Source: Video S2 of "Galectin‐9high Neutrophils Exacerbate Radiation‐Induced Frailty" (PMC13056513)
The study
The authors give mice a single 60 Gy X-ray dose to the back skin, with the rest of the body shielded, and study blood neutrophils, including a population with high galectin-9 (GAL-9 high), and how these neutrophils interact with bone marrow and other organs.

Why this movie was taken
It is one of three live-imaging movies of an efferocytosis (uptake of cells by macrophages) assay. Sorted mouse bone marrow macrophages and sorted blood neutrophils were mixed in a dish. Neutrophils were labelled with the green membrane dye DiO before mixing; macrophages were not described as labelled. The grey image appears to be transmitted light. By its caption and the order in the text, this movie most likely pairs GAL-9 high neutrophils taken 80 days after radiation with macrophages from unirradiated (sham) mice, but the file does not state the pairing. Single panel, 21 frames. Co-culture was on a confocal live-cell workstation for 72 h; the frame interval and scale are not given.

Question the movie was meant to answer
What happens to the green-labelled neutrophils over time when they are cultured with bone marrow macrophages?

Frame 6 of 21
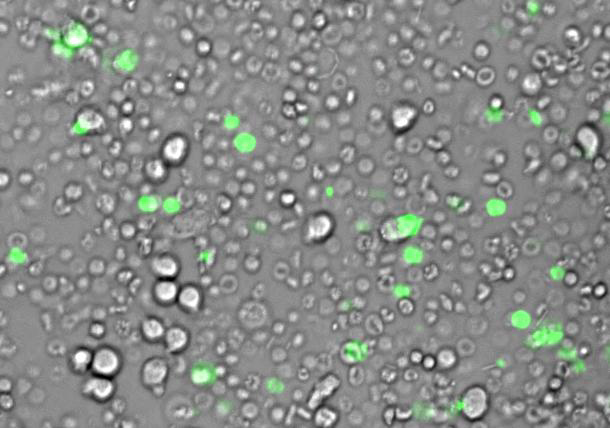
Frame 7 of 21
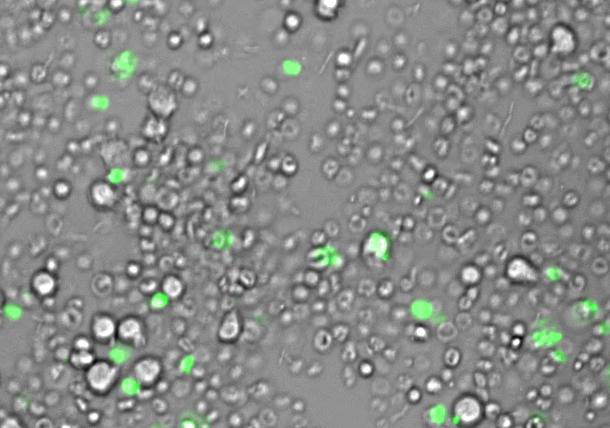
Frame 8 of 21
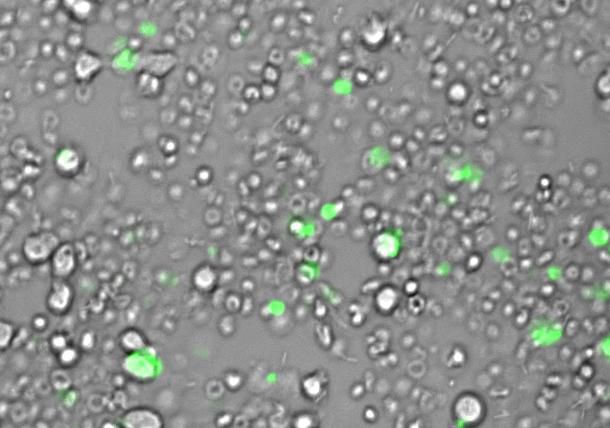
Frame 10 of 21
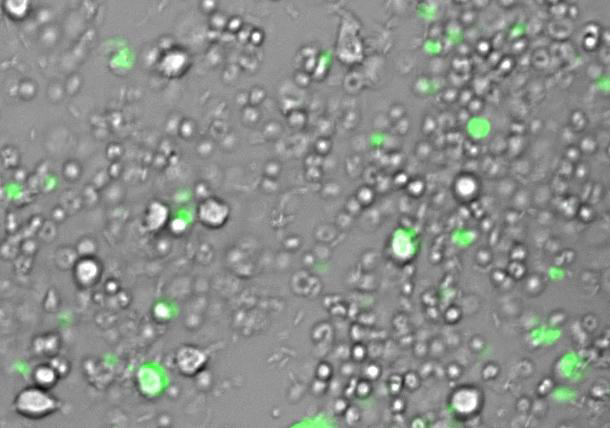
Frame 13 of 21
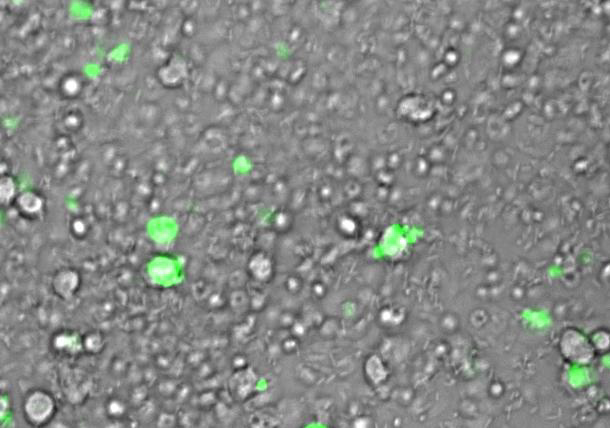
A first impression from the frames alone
Best engulfment candidate: between frames 7 and 8 two neutrophils vanish, and a macrophage-sized cell at the same spot becomes fully labelled, then its label reorganises. Seen: in frame 7 two compact DiO bodies touch large unlabelled cells. In frame 8 both are gone and a large cell close to the position of the right-hand neighbour is labelled over nearly its whole outline. It holds that site through frame 11 while smaller cells reshuffle. Its label goes from nearly uniform (9) to a rim with a paler centre (10) to patches (11), then a similar labelled cell is spindle-shaped (12). Inference: nearly constant position makes local capture more likely than a labelled cell drifting in, and the uniform-rim-patch sequence could be neutrophil membrane being sorted into phagosomes. The engulfment falls inside one unsampled interval, so surface coating or an arriving cell is not excluded.

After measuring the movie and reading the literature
Possible neutrophil swallowing falls between two frames
In one place in one movie, two green-labelled neutrophils beside a large unlabelled cell are gone a frame later and a green cell of similar size sits there; local pick-up of label is somewhat more likely than an arriving labelled cell, but swallowing itself is untested, and the later change from uniform to rim is largely made by the saturated display.

Engulfment cannot be tested here: the file has no z-sections, no macrophage label, and about one frame per hour (inferred from Fig 4Q). What can be tested is whether the large cell gained its label on the spot.

The movie asks what becomes of DiO-labelled neutrophils cultured with bone marrow macrophages. At lower left in frame 7, two compact neutrophils lie among large unlabelled cells. In frame 8 both are gone and a large labelled cell is there, its grey body about 9 px from the right-hand neighbour and of similar size. It stays close through frame 11. This is one event in one movie.

Evidence against reading it as capture comes from how loose the culture is. Of 137 compact labelled bodies, 99 have no counterpart within 40 px in the next frame, so vanishing is usual. Only 4 of 17 large cells in frame 7 have a large cell within 12 px in frame 8. Of 28 large cells with a compact neighbour, one gives a clean switch to a large labelled body. And 11 of 12 new large labelled bodies appear where almost no label was seen before, so most came from elsewhere.

Evidence for local pick-up is the joint match. This is 1 of 12 new large bodies with two or more neutrophils and a large unlabelled cell at the site one frame earlier; a uniform null expects 0.012, and 0 of 189 unlabelled large cells match. The null was chosen after the fact and ignores clustering. New bodies that look like rounded labelled cells, six of the other 11, all come at frame 13 or later. I therefore put local pick-up at 55% (internalisation about 30%, coating or binding about 25%), an arriving labelled cell at 40%, and overlap at 5%. The other two movies show no repeat among 32 new large bodies.

The uniform-rim-patch sequence is not evidence of membrane sorting. In four of five frames about half the cell is clipped: green is added onto grey, so it looks weaker wherever the cell is bright (r -0.84 to -0.92). Frame 11 is less clipped and may hold real unevenness.

The paper claims macrophage uptake, slowed for GAL-9 high neutrophils, and measures total green area (Fig 4P-R). Fig 8, the graphical abstract and the supplement legends read do not add to this. The nearest opened paper, PMC12229712, shows macrophages engulfing labelled neutrophils with a macrophage membrane marker, so nothing is left as new beyond an unresolved candidate. Membrane dye can also move without whole-cell uptake. Minute-scale imaging with labelled macrophages and raw z-stacks would decide it.

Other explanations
1. A large cell already carrying DiO moved or settled in: about 40%. FOR: 11 of 12 new large bodies had only 0-15k label within 45 px the frame before, so they were not made from neutrophils seen there; a labelled haloed cell was at (204,372) in frame 6 and a labelled body cut by the bottom edge at (194,421) in frame 7; a labelled large cell near (395,240) exists from frame 1. AGAINST: needs a landing on the spot and size of an unlabelled neighbour while two neutrophils leave (joint expectation 0.012).

2. Surface coating, membrane nibbling or passive dye transfer: a subset of local pick-up, about 25 of the 55%. FOR: green forms an eccentric crescent beyond the bright grey body; the (395,240) cell carries a one-sided cap, later a lumpy coat. AGAINST: 13 of 15 labelled bodies measured, including others, have green displaced rightward and all 15 upward, so part may be channel offset or time lag.

3. Out-of-focus overlap: about 5%; persistence over frames 8-11 argues against.

4. Membrane sorting into phagosomes (uniform, rim, patches): not supported, since 4 of 5 frames are about half clipped.

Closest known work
Nearest opened: PMC12229712: macrophages engulf PKH26-green labelled live neutrophils, with the macrophage membrane labelled; same cell pair, but driven by an infection-related protease and read at fixed times. What is left as new here: nothing beyond one unresolved candidate. 
PMC13056513 (opened; source): same assay, general uptake claim. 
PMC3022012 (opened): RAW macrophages acquire PKH26 membrane from antibody-coated B cells without whole-cell uptake; different target and minute-scale sampling. 
PMC5699187 (opened): lipophilic dyes reach recipient cells through proteins and lipoproteins; other cell types. 
PMC5495389, PMC8868099 (search excerpts only): macrophage efferocytosis of apoptotic neutrophils. PMC7612538 (excerpt only): live tracking of efferocytosis in fly embryos.

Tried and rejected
Label budget: rejected, the overlay clips. Arrival as the leading reading (my first draft): lowered after the joint test and after seeing that the comparable labelled cells are all late. Local label alone as evidence: weak, since two or more compact neighbours would be expected by chance in about a quarter of such sets of 12; only the joint match with a large cell is telling. Drift: rejected, fixed labelled bodies at about (125,55) and (545,333) barely move in frames 7-12. Duplicate frames: none, adjacent correlation 0.02-0.11. Channel offset: probable contributor, not constant. A first, looser detector of refractile cells that included small cells showed positions near chance. Rod-like or filamentous late background: nature unproven, not pursued.

